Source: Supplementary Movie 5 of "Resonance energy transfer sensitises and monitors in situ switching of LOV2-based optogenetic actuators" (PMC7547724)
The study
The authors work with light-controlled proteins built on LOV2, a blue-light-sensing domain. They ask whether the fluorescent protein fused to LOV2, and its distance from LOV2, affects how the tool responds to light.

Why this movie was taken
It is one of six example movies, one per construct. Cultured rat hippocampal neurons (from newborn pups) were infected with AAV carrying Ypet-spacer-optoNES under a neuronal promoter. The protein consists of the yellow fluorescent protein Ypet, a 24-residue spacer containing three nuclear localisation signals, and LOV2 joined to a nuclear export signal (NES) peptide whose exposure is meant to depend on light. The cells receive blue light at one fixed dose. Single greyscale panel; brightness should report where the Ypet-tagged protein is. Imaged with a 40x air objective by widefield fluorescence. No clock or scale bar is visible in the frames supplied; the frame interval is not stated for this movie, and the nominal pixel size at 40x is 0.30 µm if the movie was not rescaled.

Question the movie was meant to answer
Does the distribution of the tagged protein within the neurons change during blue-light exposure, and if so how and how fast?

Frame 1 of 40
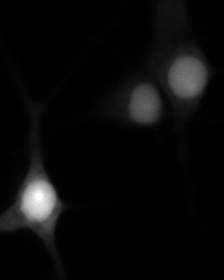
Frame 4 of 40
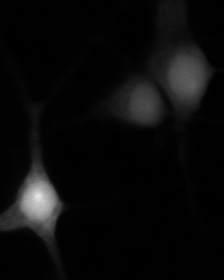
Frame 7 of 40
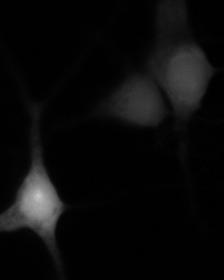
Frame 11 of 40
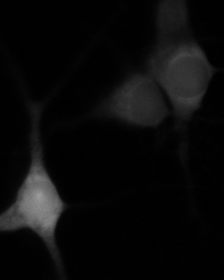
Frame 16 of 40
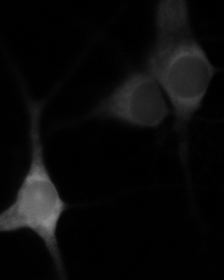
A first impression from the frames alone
The slow nucleus seems to speed up as it empties, as expected if a saturated export pathway becomes unsaturated. The frames show the brightest nucleus lagging from the start. The measured fractions in the notes also suggest that its decay is not a single exponential. Half of its fall is complete by about frame 10 and 95% by about frame 29, so the second milestone takes roughly 3 times as long as the first. A simple exponential needs about 4.3 times. Using about 28% of the starting signal as the endpoint, its apparent time constant shortens from about 12 to 14 frames early to about 7 to 8 frames after frame 16. That late value is close to the 6 to 8 frames of the dim neurons. Inference: when cargo outnumbers available CRM1 or RanGTP, the fractional export rate starts low and rises as the nucleus drains. Fewer pores or a larger nucleus would give a constant slow rate instead. The similar starting and final distributions also fit a capacity limit that is relieved by the end. This uses one bright cell and rounded values, and late rates depend strongly on the chosen endpoint. Slow LOV2 activation would also bend the curve, but it should affect all three cells alike.

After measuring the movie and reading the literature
Brightest nucleus empties slower, but all speed up
The brightest neuron's nucleus empties more slowly and its decay steepens relative to its endpoint, but the two dimmer nuclei steepen almost as much, so an overloaded export route is possible in this movie but untested as a cause and not supported in two of the four sister movies that could be tested.

When blue light exposes the export signal, all three nuclei drain into their cytoplasm, the brightest most slowly. Half its fall takes 8.7 frame intervals, against 5.8 and 5.2 in the dim cells; at the paper's roughly 13 s spacing that is about 113 s against 76 and 67 s. The first reader was right that it is not a single exponential: 95% comes 3.2 times later than 50%, not 4.3 times.

What the reader missed is that 3 of 3 nuclei bend, with exponents 1.19 in the bright cell and 1.16 in both dim ones. The visible speed-up also depends on subtracting an endpoint; the raw fractional fall rises only from 0.047 to 0.052 per frame before dropping.

The tests against saturation come first. Across five movies the brighter cell was slower in 13 of 14 within-movie pairs, but more bent in only 7 of 14, where overload predicts more bending. A shared saturable law beat separate constant rates in 3 of 5 movies and lost in Movies 3 and 6. In Movie 6 the slowest, brightest nucleus is almost exponential (1.03). At matched nuclear brightness, 7 of 11 comparisons agree within 10% with one endpoint and 1 of 11 with another. A law scaled to each cell's own starting level, with no absolute capacity, does as well or better in every movie.

In favour, Movie 5 itself is fitted well. Allowing for re-import and out-of-focus light from measured cytoplasm, one pair of saturation constants gives SSE 10.8 against 138 for constant rates, and constants learned from the bright cell predict the dim cells to 0.2-0.4% of starting signal. A slow shared rise with cell-specific rates does nearly as well (11.5), with more parameters.

Slow LOV2 activation is unlikely, since relaxation takes about 7-9 s and the fitted lag is under one frame. Nuclear size does not explain it, and pixel saturation is confined to the first two frames.

The paper averages cells over ten flashes and removes very bright ones; Fig. 1 and Supplementary Figs. 5 and 8 show no single-cell kinetics. The nearest work opened, original LEXY, reports that anchored LEXY sequesters CRM1 (PMC4748110), so a limiting receptor is plausible.

Verdict: slower export in brighter neurons is seen in these fields. Saturation as its cause is untested, about 38% as a material contributor in Movie 5, and should not be extended to all constructs. Graded expression with and without added CRM1, by confocal imaging, would decide it.

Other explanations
1) Per-cell export rate (pores, physiology, cell type) plus a shape common to all cells, such as a slow shared rise in export. For: near-equal curve shapes; bending unrelated to brightness (7 of 14 pairs); SSE 11.5 against 10.8 for saturation. Against: needs 13 against 10 parameters, a 35-frame rise of no known cause, and leaves the 13 of 14 brightness-speed association unexplained. About 0.37.
2) Optics and re-import: out-of-focus cytoplasm, slow spread into dendrites, background subtraction and normalisation shape the curve. For: widefield haze is not fixed by the data and matched rates change with endpoint. Against: constant-rate models that use measured cytoplasm for haze and import still miss the shape. About 0.20 as main cause of the bending.
3) Slow LOV2 activation. Against: in-cell relaxation about 7 s for the family, 9.2+-2.9 s for Ypet-spacer-optoNES, with frames about 13 s apart, so adduct should settle in a few frames (inference); fitted lag under 1 frame. Under 0.05.
4) Larger nucleus in the bright cell. Against: 878 px, against 1105 and 819. Under 0.05.
5) Pixel saturation. Against: early frames only; half-time 8.7 frames without the bright spot and 9.0 within it. Under 0.03.

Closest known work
Nearest opened: PMC4748110 (passages), original LEXY. Same light-driven NES; half-times under 1 min; cargo size and DNA binding slow export; chromatin-anchored LEXY sequesters CRM1 and blocks export of another cargo, so CRM1 can be made limiting. Left as new: only the within-field association of brightness with slower export of a free cargo (13 of 14 pairs) and the common non-exponential shape; neither was in the passages I read.
PMC8387026 (passages): iLEXY in fly embryos; fast export and tuned recovery; no brightness-rate link in passages returned.
PMC7503480 (keyword passage): NES assay; nothing on saturation returned.
PMC11020410 (abstract only): steady-state saturation in dextran transport; different cargo.
Saturable receptor-mediated transport is established knowledge; I did not retrieve a paper showing it directly for NES cargo.

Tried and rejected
Exponential with free endpoint: structured residuals in 3 of 3 cells. Bleach correction: does not remove bending. One shared constant rate with cell-specific import: fails. Activation lag: under one frame. Nuclear size: bright nucleus not unusual. Shared saturation in Movie 6: rejected, also after dropping the odd bottom cell (SSE 148 against 48.7). Movie 3: the fitted saturation constant runs far above the signal, meaning no saturation. Matched-brightness rates: 7 of 11 or 1 of 11 agree, depending on endpoint. Bending against brightness: 7 of 14 pairs. AIC treats correlated frames as independent and is only a ranking. Movie 2: export too small and fast for a shape fit.

